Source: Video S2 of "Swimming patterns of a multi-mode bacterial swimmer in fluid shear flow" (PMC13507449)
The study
The authors film the soil bacterium Pseudomonas putida, which carries a tuft of flagella at one pole and can swim with the flagella pushing, pulling or wrapped around the cell body, in a microfluidic channel with or without flow.

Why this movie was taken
It is an example of raw data next to the output of their image analysis toolbox. Left: raw fluorescence, cell bodies red (FM4-64 membrane dye), flagella green (Alexa Fluor 488 on modified flagellin, FliC S267C). Right: the toolbox output on white, with red and green channels segmented separately. One fixed, thin focal plane (about 0.7 µm), 100 frames per second; printed clock 0.00 to 0.99 s. Scale bar 5 µm. Probably the motile stained strain; flow rate and height above the channel floor are not stated for this movie.

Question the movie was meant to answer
Can cell bodies and flagella be detected and followed in the raw recording, and how are they placed relative to each other and to the movement?

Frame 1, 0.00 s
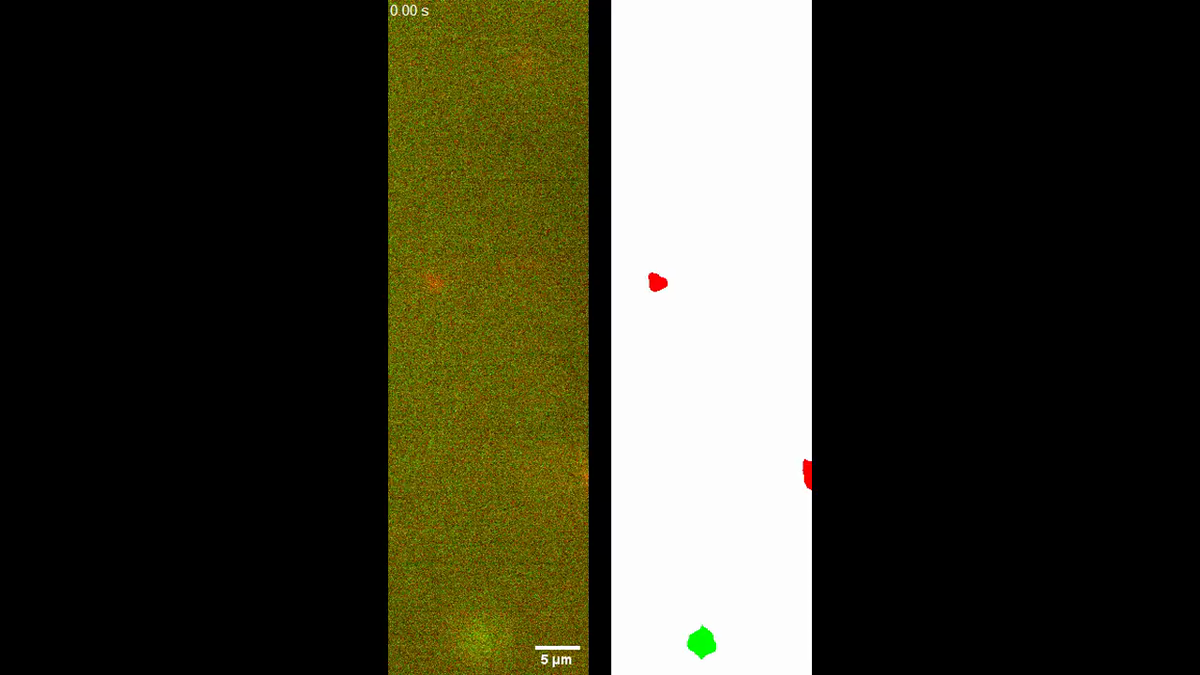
Pseudomonas putida is a rod-shaped soil bacterium that swims with a tuft of helical flagella anchored at one pole. Rotary motors in the envelope, driven by ion flow across the inner membrane, spin these filaments. From other work, one rotation direction makes the tuft push the body; the opposite direction makes it pull from the front or wrap around the body, and switching between modes reorients the cell. Shear adds a torque that turns body and tuft, so the experiment asks where the flagella sit relative to the body and to its movement. FM4-64 marks the cell membrane, while Alexa Fluor 488 on FliC marks the filaments.

At this moment no cell has both parts detected. One cell gives a compact FM4-64 patch about 2 µm across, plausibly a body tilted or only partly in the thin focal plane; a second is cut off by the field edge, and a third is faint and undetected further along. A blurred FliC signal, 4–5 µm wide, has no detected body, yet weak FM4-64 overlaps it in the raw image, so it is probably a whole cell out of focus rather than shed filaments. An even larger blur beside the edge body also carries both markers, probably a cell well out of plane. A missing detection therefore does not mean a bald cell. Swimming mode, direction and any flow cannot be read from a single frame.

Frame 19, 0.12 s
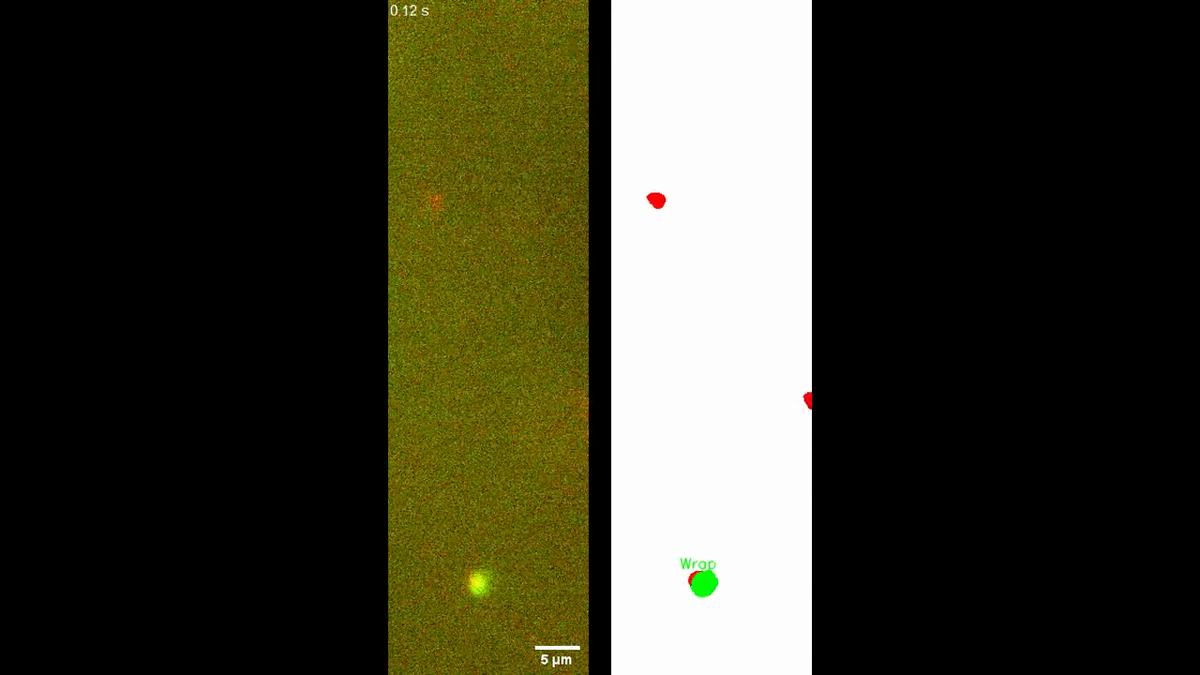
Flow is probably carrying these cells: over 0.12 s the three detected cells move almost in parallel, with little sideways drift. The complete FM4-64-marked body covers about 9 µm, and the FliC-marked cell about 6.5 µm, or roughly 75 and 55 µm/s. A faint body leaves downstream at about 75 µm/s, while the large two-marker blur beside the edge body makes very roughly 50. Free swimmers would be expected to head in different directions. Swimming along or against the stream, or different heights in the shear, could explain the speed differences.

The FliC-marked cell comes into the focal plane, by swimming, turning or drifting: its diffuse tuft sharpens, and the weak FM4-64 signal that overlapped it brightens about fourfold into a compact body. It is therefore a cell with flagella. From 0.03 s the toolbox calls it "Wrap", consistent with filaments folded around the body. However, the compact outline, about 2 µm for the body, would also fit a cell seen nearly end-on, with its tuft above or below the body. The other in-focus bodies still show no FliC of their own, so their swimming mode remains unknown.

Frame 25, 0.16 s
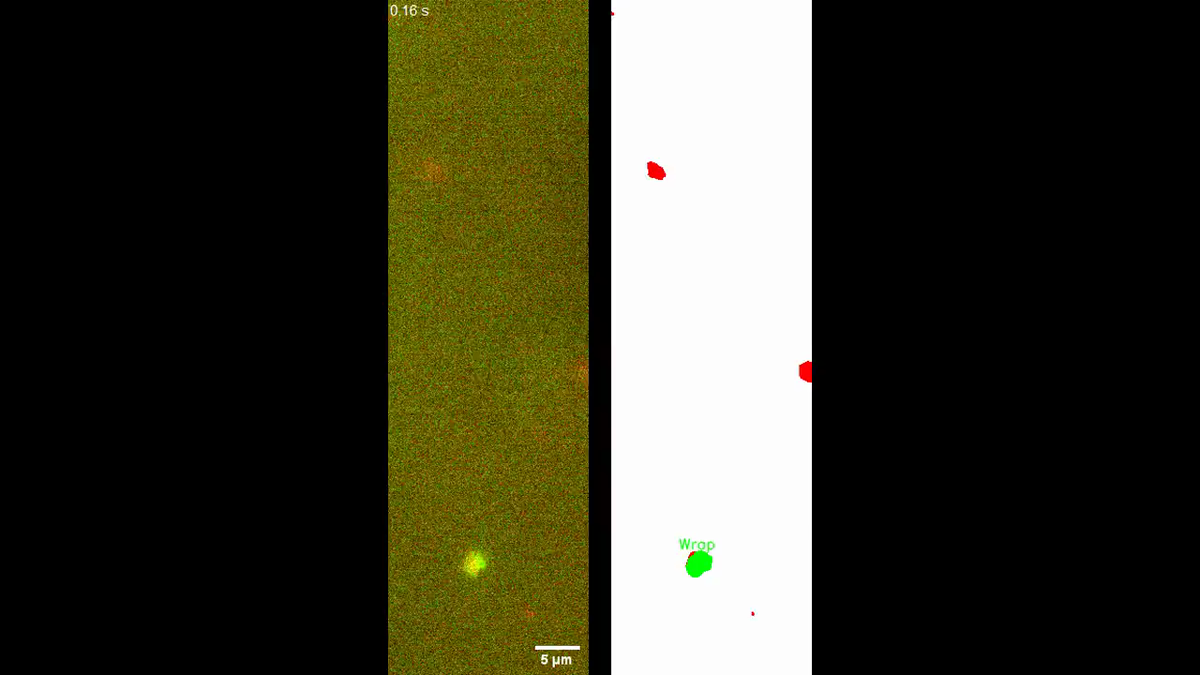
The stream still appears to carry every cell the same way, and the speed gap persists. The two FM4-64-only bodies, on opposite sides of the field, both advance about 3.3 µm (roughly 80 µm/s), while the FliC-marked cell advances only about 2.2 µm (roughly 55 µm/s). The matched pair supports shared transport. The slower cell may be swimming partly against the stream or sit in a slower layer; these frames cannot separate the two.

The slower cell keeps its flagella close to its body. Its FliC signal changes from nearly round to lobed and irregular, while the FM4-64 signal stays overlapping it or at its edge. Filament rotation, body wobble or a slight tilt through the thin plane could each cause this, but no filament swings out to push or pull. "Wrap" therefore still fits, though an end-on cell does too. A faint membrane signal behind it, moving the same way, is probably another body entering focus.

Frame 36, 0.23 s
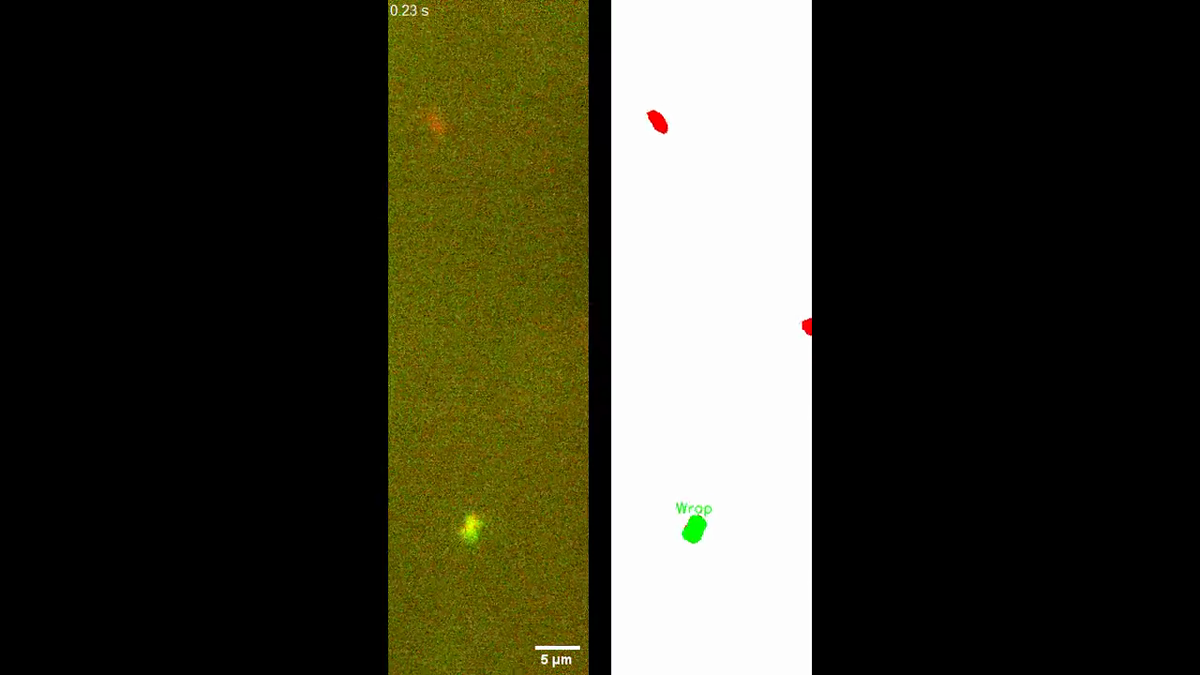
The stream still seems to carry all the cells together, with the FliC-marked cell lagging (about 55 µm/s against 70–80 µm/s for the two bodies without visible flagella). That cell's body shifts around within its flagella: its FM4-64 signal lies on the trailing flank at 0.18 s, is centred at 0.20 s and reaches the leading edge by 0.22 s. Because a spinning tuft makes the body counter-rotate, this probably reflects wobble, although shear-driven turning or filaments moving across the focal plane could look alike. The two signals never separate, so "Wrap" still fits; the side-switching offset cannot define a pusher or puller.

The leading body probably turns or drifts further into the thin plane. Its patch brightens and lengthens into a rod about 3 µm long, oblique to its travel. No FliC appears, so its tuft may be out of plane or unstained. The faint trailing body I thought was entering focus has not become a lasting detection.

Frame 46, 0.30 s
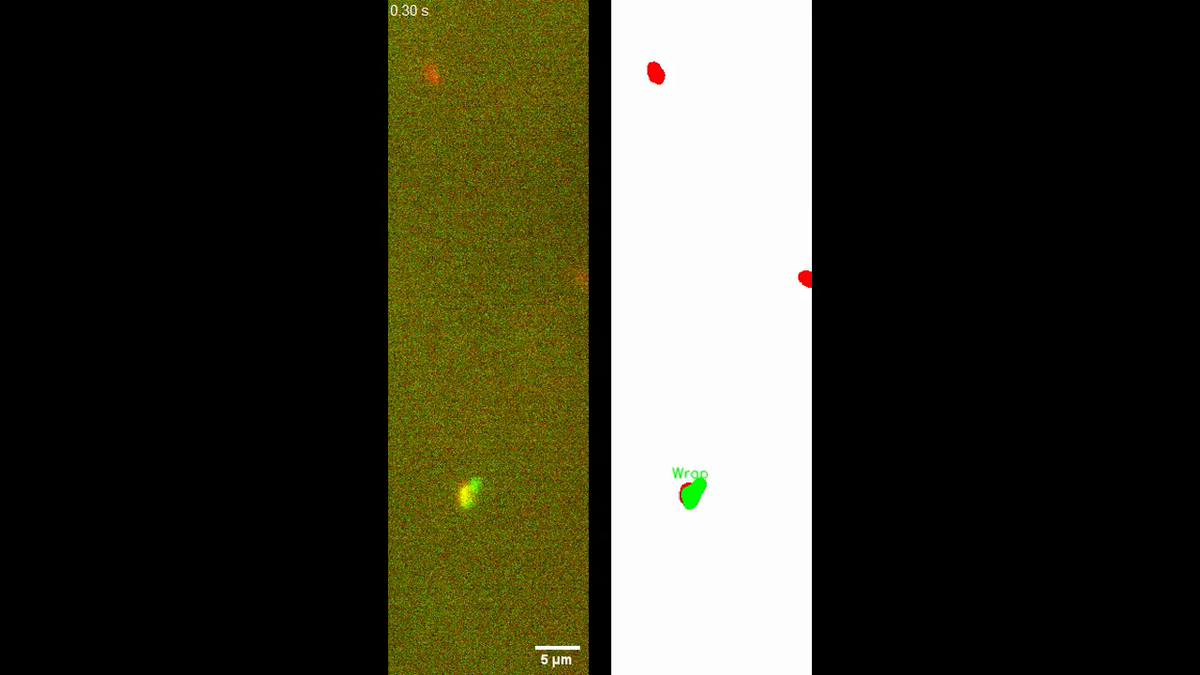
The cell with visible flagella now shows filaments along more of its body, which strengthens the case for wrapping. From 0.24 to 0.28 s its FM4-64 signal sits mainly at the leading end, with most of the FliC signal trailing. A FliC lobe reaches forward beside the body at 0.25 s, is no longer distinct at 0.28 s, and returns at 0.30 s, when FliC runs from the rear to beyond the front and the body shows along one flank. Filaments turning around a counter-rotating body, passing in and out of the thin plane, would probably do this; cell tilt in shear could contribute. A purely end-on cell now fits less well, but no filament helix is resolved.

Transport is unchanged: this cell covers about 3.9 µm (55 µm/s), the others about 5.4 µm (75–80 µm/s). The leading body continues to brighten and its outline narrows while its length stays near 2.2–2.4 µm. It is therefore probably drifting further into the focal plane rather than turning; still no FliC appears with it.

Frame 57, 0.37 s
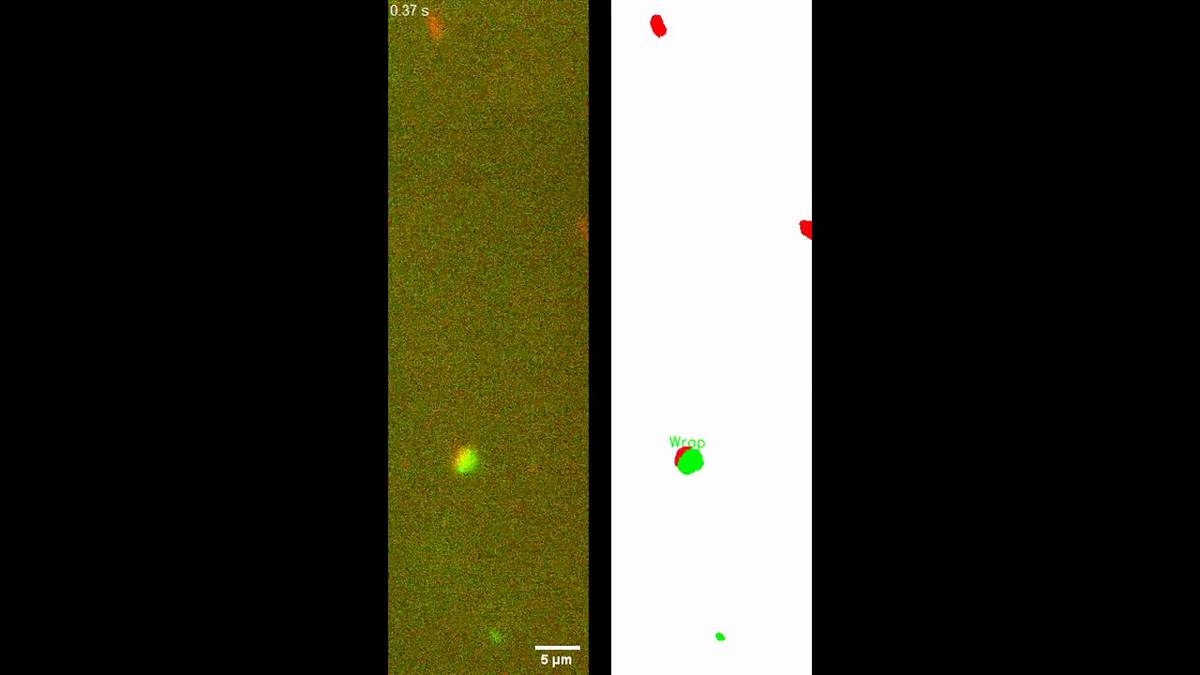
The cell with visible flagella probably shifts slightly relative to the thin focal plane while keeping its filaments close to its body. Its FliC signal forms an oblique streak about 3.5 µm long through 0.32 s, with the forward lobe still present, swings briefly toward the direction of travel at 0.33 s, then shortens to a rounded patch about 3 µm across by 0.36–0.37 s. The FM4-64 body does not shorten with it: it stays about 2.4 µm long but becomes a little wider and dimmer. Slight defocus, or filaments moving around the body, therefore fits better than a cell tipping end-on. The body stays mostly on one flank, giving no support for repeated side-switching from counter-rotation.

A second FliC signal enters from upstream at 0.31 s and moves with the others at very roughly 70 µm/s. It is small and dim, with no FM4-64 partner, so it may be part of a tuft grazing the plane or a shed filament. The established speed gap persists: about 55 µm/s against 75–80 µm/s.

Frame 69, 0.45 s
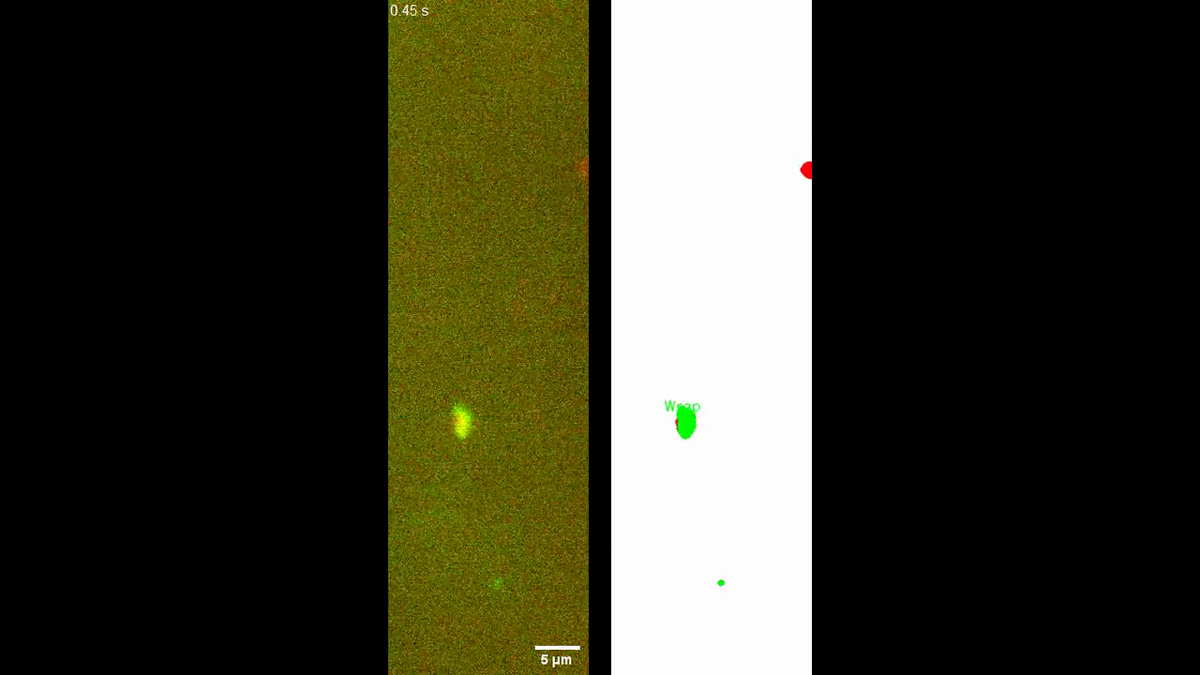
The cell with visible flagella probably returns to better focus with its filaments still lying along its body. Its rounded FliC patch persists to 0.38 s, then lengthens by 0.40 s into a streak about 3.5 µm long, while the body regains its narrower outline. FM4-64 overlaps the streak's middle and rear, while FliC reaches slightly beyond the body downstream. This return favours temporary defocus or filament motion over a lasting rearrangement of the tuft, and "Wrap" still fits. The downstream extension alone cannot show a puller, because swimming direction relative to the fluid is unknown.

Between 0.42 and 0.44 s the streak's lean flips from one side of the travel axis to the other. Filament rotation or body wobble could probably do this faster than steady shear turning, but no helix is resolved.

The leading body leaves downstream after 0.41 s. The small FliC signal, still without a body, moves at about 75 µm/s, near the edge body's 80; the wrapped-looking cell still lags at about 52.

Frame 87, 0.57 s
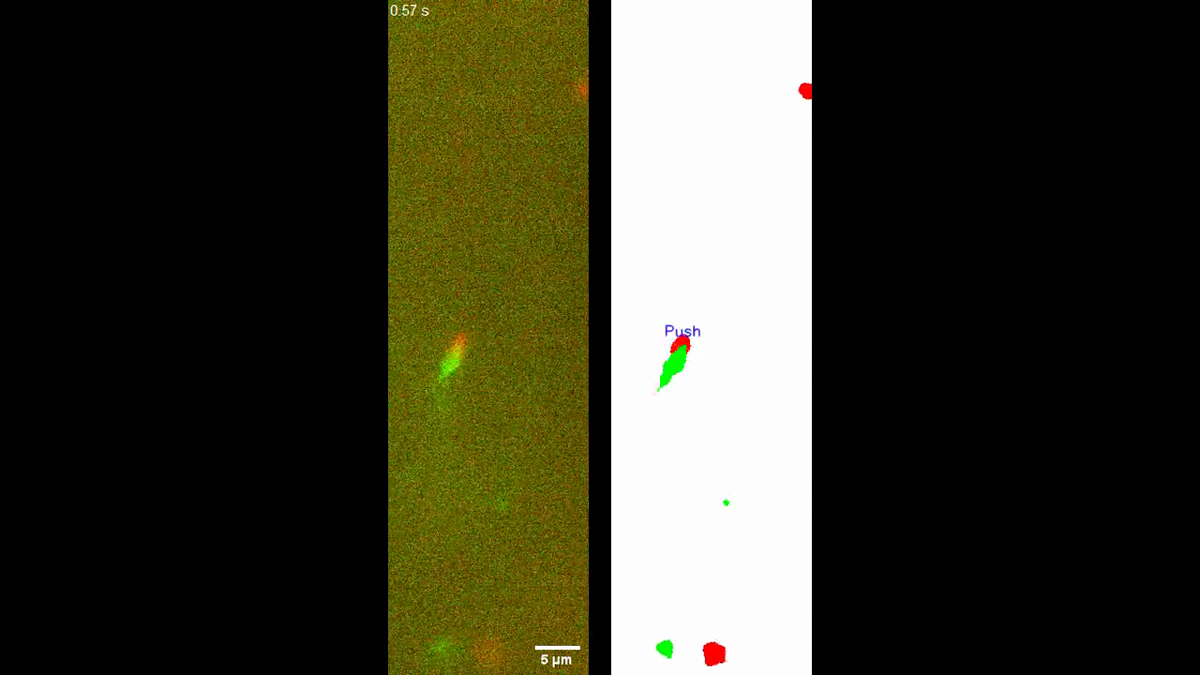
The cell with visible flagella separates body from tuft within about 50 ms, probably by unwrapping into a pushing arrangement. FliC overlaps the body through 0.53 s, with a brief forward hook at 0.49 s. The FM4-64 body then advances at roughly 110 µm/s while the FliC-marked tuft keeps its earlier pace of about 60, so by 0.57 s the body leads a tapering tuft, about 6 µm in all. In other work, reversed rotation unfolds a wrapped tuft in a rapid, whip-like stroke and the cell goes on as a pusher [PMC5711944]. A steeply tilted cell turning into the plane could also expose a hidden offset, but the body's outline was already about 2.4 µm long while wrapped, which makes that less likely. The toolbox switches to "Push" at 0.53 s, before the separation is clear.

"Push" also depends on swimming relative to the fluid, and so brief a displacement cannot yet separate swimming from unfolding.

The edge body and small FliC signal still travel at about 74 µm/s. A faint FliC patch upstream moves at about 75 µm/s and closes to some 5 µm behind the slower cell; this steady approach marks it as a separate object. Diffuse FliC and FM4-64 signals enter upstream about 5 µm apart; whether they belong to one cell is unclear.

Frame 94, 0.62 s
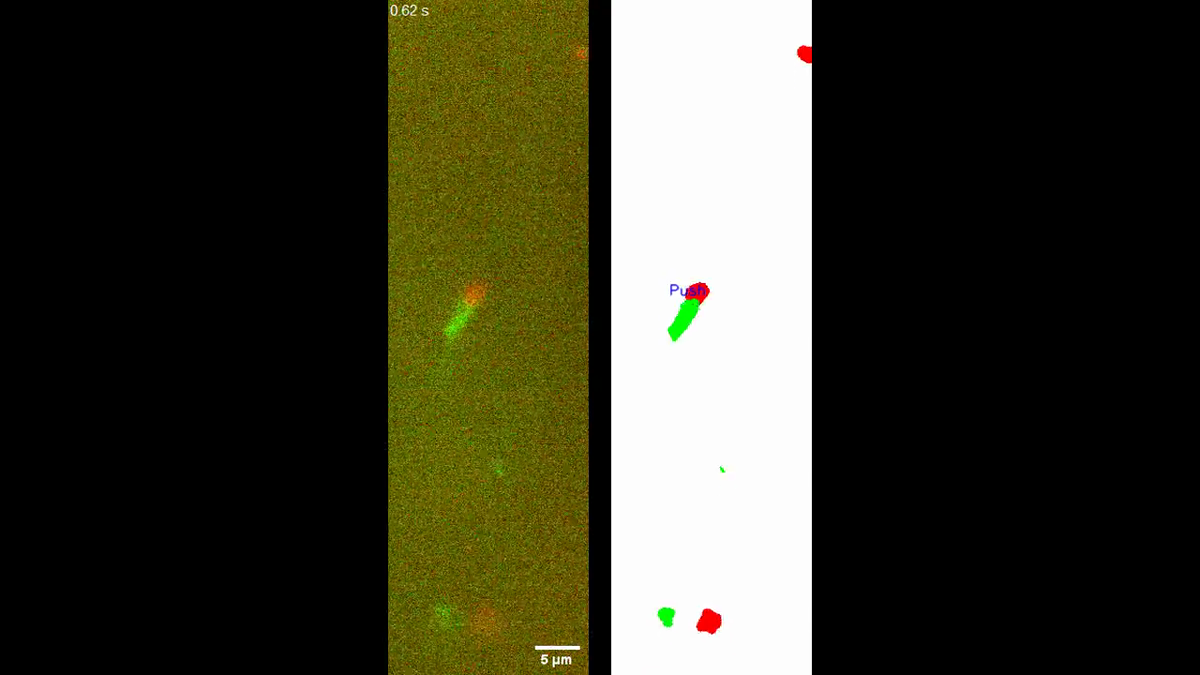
The cell with visible flagella is now probably swimming downstream as a pusher. Its body moves about 5.5–6 µm in 0.05 s (110–120 µm/s), overtaking the 70–80 µm/s of its neighbours that it had lagged at about 55. It also drifts sideways by 1.5–2 µm, roughly along its own long axis and toward the body end. From 0.58 s the tuft has reached the same speed, so the body is no longer just pulling clear of it. This makes a puller swimming upstream unlikely and strengthens real unwrapping over a mere tilt. In other work, wrapped *P. putida* swims flagellated pole first at about 15 µm/s, and pushing reverses it and is faster, about 25 µm/s [PMC5711944]; a pole facing upstream would explain lagging and then leading. A shift into faster flow could add speed, but would not by itself explain the drift.

The body stays ahead of an elongated FliC streak about 5 µm long. The faint FliC patch behind keeps its own steady 75 µm/s: it came closest, about 4 µm behind the tuft, near 0.59 s and is now being outrun, so it is a separate cell or shed filaments rather than part of this tuft. The upstream FliC and FM4-64 signals travel together at about 70 µm/s, still without a visible connection.

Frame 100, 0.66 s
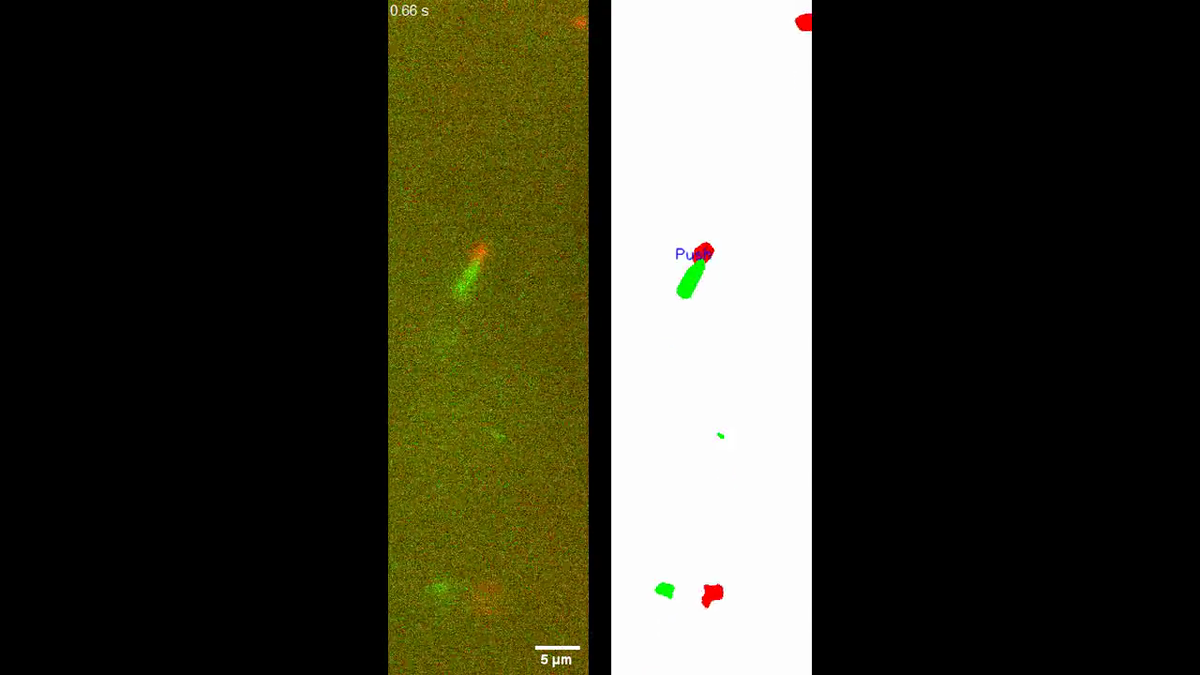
The cell with visible flagella keeps swimming downstream as a pusher. Its FM4-64 body stays in front of a FliC tuft about 5 µm long, with no return to overlap, so the new arrangement has lasted at least 0.09 s. The body covers about 4.5 µm in 0.04 s (roughly 110 µm/s), against roughly 70–85 µm/s for the other signals, and drifts about 0.6 µm sideways toward its body end. If the neighbours approximate the local flow, the excess is about 25–40 µm/s, directed roughly along the cell's oblique axis, as propulsion by the trailing tuft would produce. A different height in the shear could still account for part of the forward excess.

The faint FliC patch, steady at about 75 µm/s, drops farther behind this tuft. The upstream FliC and FM4-64 signals still travel together about 5 µm apart, without a visible link.

